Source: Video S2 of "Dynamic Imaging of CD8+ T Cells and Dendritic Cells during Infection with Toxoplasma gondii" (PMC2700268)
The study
The authors use 2-photon microscopy of explanted mouse lymph nodes, kept at 37°C in flowing oxygenated medium, to watch dendritic cells and CD8+ T cells with and without infection by the parasite Toxoplasma gondii. Infected mice receive 10,000 parasites of the Pru OVA strain (Prugniaud, engineered to secrete ovalbumin) into the peritoneal cavity.

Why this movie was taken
It is part of the description of dendritic cells in the lymph node. The mice are CD11c-YFP transgenics, in which the CD11c promoter drives YFP in dendritic cells (yellow). Each frame is a 3D view of a 21 µm stack. The caption describes two panels, uninfected (left) and infected with Pru OVA (right, day 3), with a clock; the frames seen show only one panel and no clock, so which condition is shown is unsure. Stacks in this study were typically taken every 30 to 45 s; the exact interval and scale here are not given.

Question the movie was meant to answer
What shape are the YFP-labelled cells, and how do they move over the recording?

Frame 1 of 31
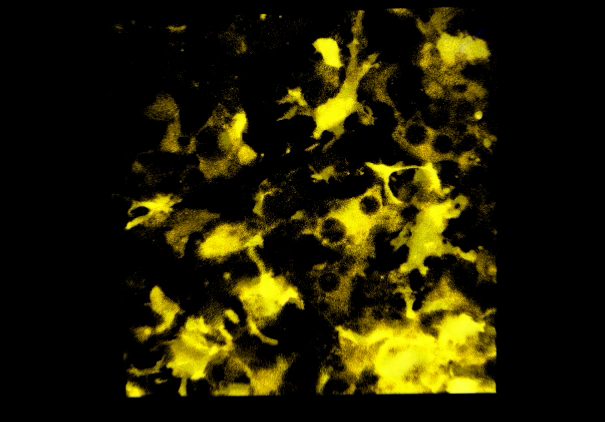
Dendritic cells in a lymph node collect antigen, process it and display peptides on MHC to passing T cells. They have long processes and thin membrane folds, which let one cell touch many lymphocytes at once. In other lymph node studies, resident dendritic cells stay largely in place while their processes keep probing and T cells crawl among them. Here YFP driven by the CD11c promoter fills these cells. Some lymph node macrophages also express CD11c, so not every labelled cell is certainly a dendritic cell. The movie asks what shape these cells take and whether they migrate or only move their processes, as a basis for judging how Toxoplasma infection changes them.

At the start the labelled cells form a dense, irregular population. Several have a thick body with branching arms, others are compact or spread into sheets, and some neighbours appear to touch, though stacking through 21 µm could make separate cells overlap. Brightness varies, probably with YFP content and depth. Smooth round gaps indent or sit inside several cells; since soluble YFP normally enters the nucleus, these are probably unlabelled lymphocytes being enfolded, or large vacuoles. Parasites are not labelled, so shape alone cannot tell whether this node is infected, and movement cannot yet be judged.

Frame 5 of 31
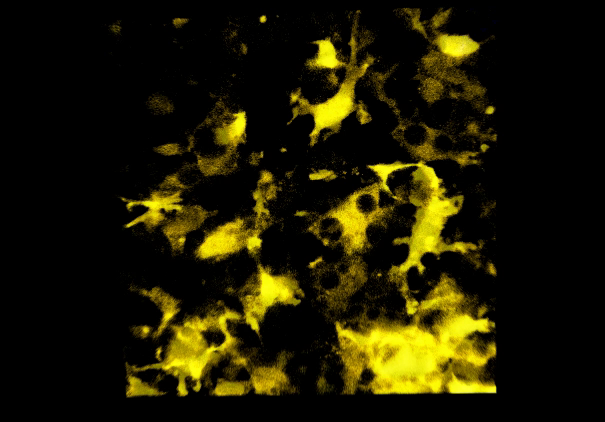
The dendritic cells are remodelling their processes while most bodies hold their place, which fits the resident probing behaviour known from other lymph nodes. If the usual 30 to 45 s interval applies, this took about two to three minutes. Below the centre, one cell loses most of its visible link to the neighbour above by the third frame, and its broad body and lower arm then narrow. The branched cell near the top draws its side branches inward but keeps its body and long arm. Toward the lower left, another cell's arm comes to curve around a dark round space, perhaps an unlabelled lymphocyte. Local actin assembly and myosin contraction probably drive such changes, though movement out of the stack could mimic some retraction.

The two round gaps in the central cell keep their size and position. Freely crawling T cells would probably have moved on, so vacuoles, ingested cells, arrested lymphocytes or YFP-poor nuclei now seem likelier.

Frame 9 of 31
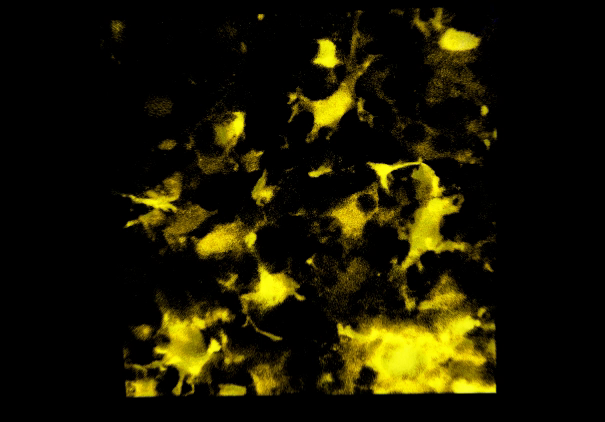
The dendritic cells keep reshaping their edges around nearly stationary bodies, and one process now both lengthens and thins. The cell below the centre draws its broad lower sheet into a slender, bent process that reaches farthest by the last two frames, while the stretch joining it to the body becomes barely visible. Actin-driven extension with withdrawal of the surrounding membrane would probably do this, letting the cell sample new ground without crawling.

The lower-left cell opens the loop it had formed around the dark space: between the second and third frames the arm separates, and its lower stump then thickens into a knob, consistent with retraction. The dark space itself stays beside the body, so opening the ring did not visibly release whatever fills it, and no labelled T cell shows what that is.

In the central cell the upper gap persists, while the rim of the lower one fades and breaks. The cell's body and the upper gap's rim lose brightness in about the same proportion, a fifth to a quarter, so this is dimming of the whole cell and does not separate a vacuole from an enfolded neighbour. A similarly dim cell beside the star-shaped one on the left holds its brightness, so the loss is uneven, and movement in depth probably adds to any bleaching.

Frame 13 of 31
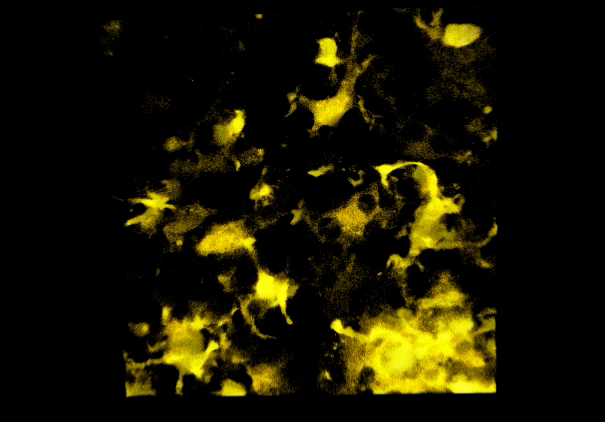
The dendritic cells keep anchored bodies while swapping processes, so extension and withdrawal run side by side within one cell. The cell below the centre narrows its body and pushes out a second arm, which starts as a short stub by the third frame and lengthens steadily to the last. With the older slender process, it now flanks a dark space. That process is again visibly joined to the body, so the earlier gap was probably a stretch too thin or dim to see. A strand also reappears toward the neighbour above, suggesting renewable contact, though overlap in depth remains possible.

The large branched cell at the right hooks and thickens its lower foot while the strand below fades, and spreads a thin sheet and long arm on its far side. Local shifts in actin assembly and contraction would fit this.

The central cell's upper gap stays put, which argues against a freely crawling T cell there but cannot separate a vacuole from an arrested neighbour.

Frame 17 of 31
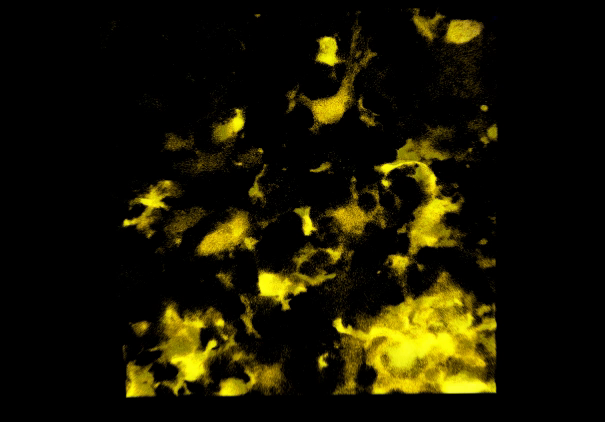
The dendritic cell below the centre has turned its probing toward its other side, exchanging processes while its body stays anchored. Its newest arm shortens from the next frame onward to a knobbed stub, the older slender process shortens and breaks up, and the strand to the neighbour above is gone by the second frame. Meanwhile a broad lobe becomes a fork, whose branches partly encircle a round dark space by the fourth frame and then flatten into a longer arm. A local burst of actin assembly there, with contraction on the abandoned side, would probably do this. An unlabelled lymphocyte may fill the space, though part of the rim could belong to a fainter cell entering the stack.

The large branched cell at the right gains a thin sheet above its arch while its far long arm fades. Between these cells, a small labelled piece enlarges, elongates and shifts toward the new fork; it may be a moving cell or just the tip of a deeper one.

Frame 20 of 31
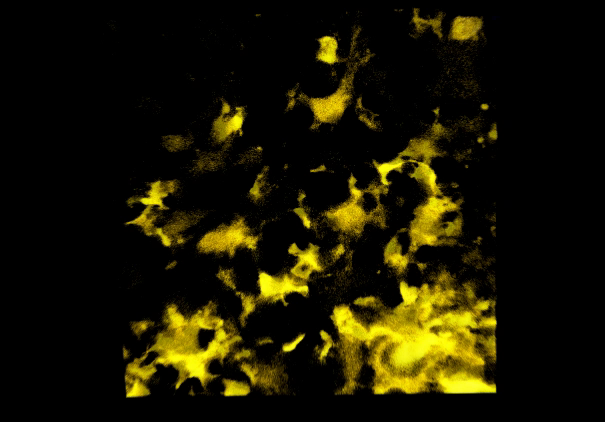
The dendritic cells below the centre dismantle one membrane enclosure while others nearby are being built, and their main bodies stay anchored. The rim around the round dark space opens: its far side separates and dims, the long arm beneath fades to a remnant, and the near side condenses stepwise into a bright, horned structure with a small hole. That structure is now compact enough that it is more likely a second cell, or a sheet rising from depth, than simply the fork of the anchored cell.

The lower-left cell thickens its knob and outer arm toward each other and, by the last frame, again closes a ring around the same dark space it had opened earlier. The site, and perhaps its occupant, has therefore outlasted the membrane around it. The right-hand branched cell swells its foot into a lobe that curls round a dark oval beside its own body, and the dense cluster widens its slender, knobbed arm into a thick lobe, probably by branched actin assembly filling a sheet between protrusions. Below the centre, two narrow labelled pieces appear or lengthen, but they could be crawling cells or process tips entering the stack.

The small piece I flagged as possibly moving now stays near its place and thins, which favours a process tip. The central cell's upper gap persists, its adjoining process thickening, so it still does not behave like a freely crawling T cell.

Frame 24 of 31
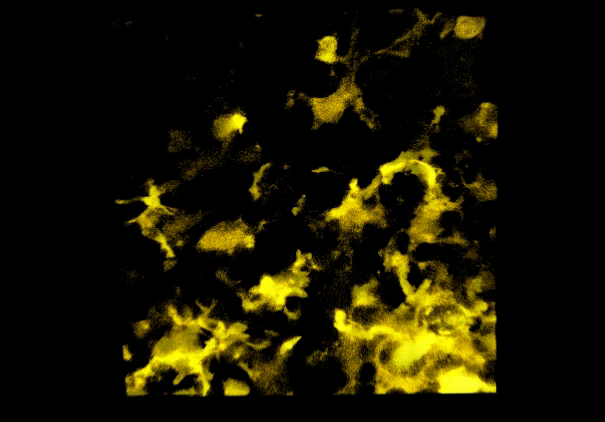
The dendritic cells are building bridges and cups faster than their bodies move, so local membrane turnover still dominates over migration. Below the centre, the horned structure becomes increasingly joined to the anchored cell by a widening sheet, and its small hole opens by the last frame. That weakens my second-cell reading and favours one cell's fork, though overlap remains possible. Under the same body, a faint patch brightens and curves into a cup around a dark round space, perhaps engaging an unlabelled lymphocyte.

The central cell thickens its arm toward the right-hand branched cell's arch. Its upper gap stays in place, but its rim thins on the side facing the arch and a haze of label covers it in the last two frames, probably because the arm passes over it. A space that holds its position this long could be a vacuole or an arrested neighbour, and the changed rim does not decide between them. The right-hand cell's foot becomes linked to the dense cluster below, and near the top a slender process lengthens toward the branched cell there, probably by actin-driven extension. The lower-left cell keeps its dark space enclosed and starts to narrow it by the last frame.

Of the two narrow pieces, one lengthens then shortens while the other breaks up and disappears, fitting process tips better than crawling cells, unless they left the stack.

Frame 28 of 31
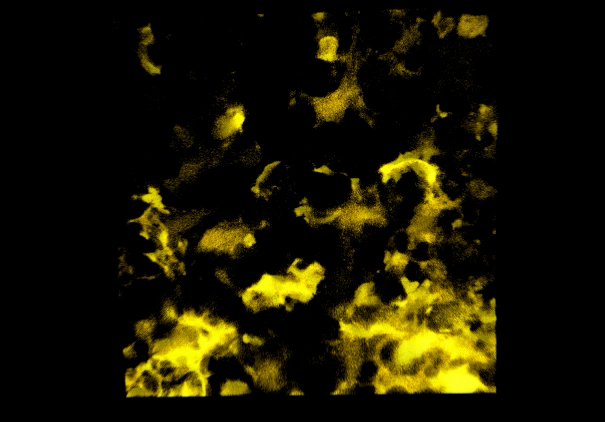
The dendritic cells trade recent bridges and cups for new arms and sheets, so these contacts look brief while the bodies still stay anchored. The cell below the centre shrinks its cup from the first step, leaving a stub and then only a shallow notch, while its fork fills into a thick lobe with a hooked end. That steady merging further favours one cell. Any lymphocyte in the cup was held only briefly.

The central cell loses its link to the right-hand arch early, then builds a slender arm on its opposite side that joins a formerly separate piece, revealing that piece as probably its own process tip. The right-hand cell's foot also separates from the cluster below.

The lower-left cell closes its long-lasting dark space to a slit within the first two steps, by membrane spreading over it or by its contents leaving, and replaces fine spikes with a broad ruffled margin. The star-shaped cell above it withdraws side spikes as its lower end spreads into a lacy sheet, probably a shift from bundled to branched actin. A curved piece appearing in the formerly empty upper corner could be a migrating cell or a process entering the stack.

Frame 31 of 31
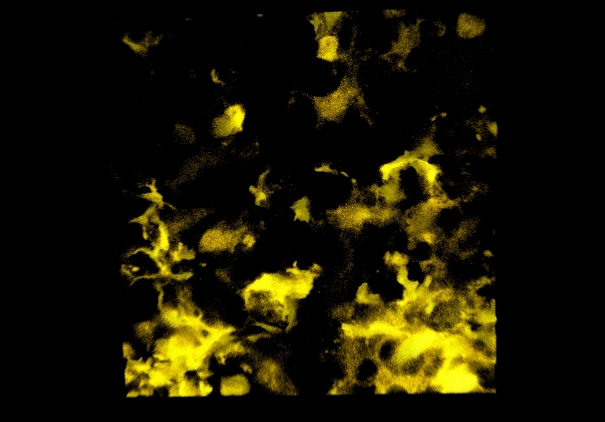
The dendritic cells end as they began, redirecting processes around mostly anchored bodies. The cell below the centre shrinks its hooked end while its lower margin spreads and drives out a pointed process, which lengthens over the last two frames. Thin strips appear beneath it, leaving a partly enclosed dim space toward the lower-left cell. They may be edges of one curved sheet, or a neighbour's processes.

The star-shaped cell resolves its lacy sheet into long arms, one brief spike nearly vanishing by the end, so sheets and spikes interconvert within a few frames, probably through changing actin organisation.

The right-hand cell now appears to rebuild the bridge: a broad, smooth sheet spreads from the tip of its arch down onto the central cell, the reverse of the earlier arm, and narrows the dark space under the arch. The central cell loses its visible link to the piece opposite, which persists as a compact, pointed body. That weakens my process-tip reading. The upper-corner piece withdraws its tail and spreads toward the edge, compatible with crawling but not proof. A folded sheet also spreads in from the border beside the rounded cell near the top, probably a neighbour coming into view.

Overall, these cells are branched or sheet-like, and most probe without migrating; their shape alone cannot reveal infection.

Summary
Dendritic cells display antigen to passing T cells and gain reach by continually rebuilding processes and membrane folds, probably through local actin assembly and contraction. Clocks in the study's other time-lapse movies advance 30 or 45 s per frame, so these 31 frames probably span about 15 to 22 minutes; the true interval is not given.

From frames 1 to 9, the cell below the centre loses its link to its neighbour and draws a broad sheet into a slender process, while its body stays put. By frame 17 it has withdrawn newer arms and turned its probing to the opposite side. A cup beneath it is clear at frame 24 and nearly gone by frame 28; by frame 31 its lobe and lower margin have spread. The lower-left cell opens a ring around a dark space at frame 7, closes it again by frame 20 and fills it by frame 26. The star-shaped cell on the left alternates between spikes and lacy sheets late on. The central cell bridges to the right-hand cell and loses the contact, and the right-hand cell then appears to rebuild it with a sheet.

Dimming is uneven. The top branched cell's body loses over half its brightness, while the lower-left cell ends brighter than it began. Bleaching alone does not explain this; a slow change in depth probably contributes, so some arms that appear or vanish may have entered or left the stack.

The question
The YFP-labelled cells are varied: most are branched or sheet-like with irregular bodies, and a few are compact and rounded (frames 1, 17, 31). Most bodies stay near their starting place once slow tissue drift is removed, while arms, cups and sheets change within a few frames. The cell below the centre shows this best (frames 1, 9, 17, 24, 28, 31). A few pieces shift or appear, but entry from outside the stack could explain them.

The movie answers the question partly. Shape and process dynamics are clear for this single panel. Speeds cannot be measured without scale and interval, and the effect of infection cannot be judged because the condition is unknown.

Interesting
1. Dark spaces last for very different times. The right-hand arch borders one in frames 1 to 31, the lower-left cell keeps one at the same place until about frame 25 although its ring opened in between, and the cup below the centre lasted only a few frames. T cells in lymph nodes average over 10 µm/min [PMC4865483], so the lasting spaces would need an arrested cell or a fixed structure. In the study's Video S6 (infected, day 3), labelled T cells sit in similar cups, so lymphocytes are plausible. I am confident of the durations, but not of the contents. Labelled T cells, with a vessel or stromal marker, would test this.

2. Smooth round gaps lie in the central cell, a faint cell below it and a faint cell in the upper right (frame 1). The central cell's upper gap keeps its place to frame 31. The authors' caption to Video S4 describes vacuolated dendritic cells after infection (day 5), so vacuoles are a live alternative to enfolded lymphocytes. The gaps do not prove infection; a membrane or vacuole dye and labelled parasites would decide.

3. A rounded cell near the top keeps its place and few processes, while another in the upper right becomes smoother and, beyond tissue drift, shifts by about two-thirds of its width toward the edge (frames 5 to 28), shrinking and dimming as if leaving the stack. They could be another subset, macrophages or stressed cells. Confidence is moderate for the shapes and the shift, low for identity. Staining for CD169, F4/80, dendritic cell subset markers and death markers would help.

4. The star-shaped cell extends its branches far toward the lower-left cell (frames 17 to 31). This could be process-led crawling or overlap with a second cell; confidence is low. Sparse photoconversion would separate these, and Arp2/3 inhibition would test the sheet-to-spike switching.

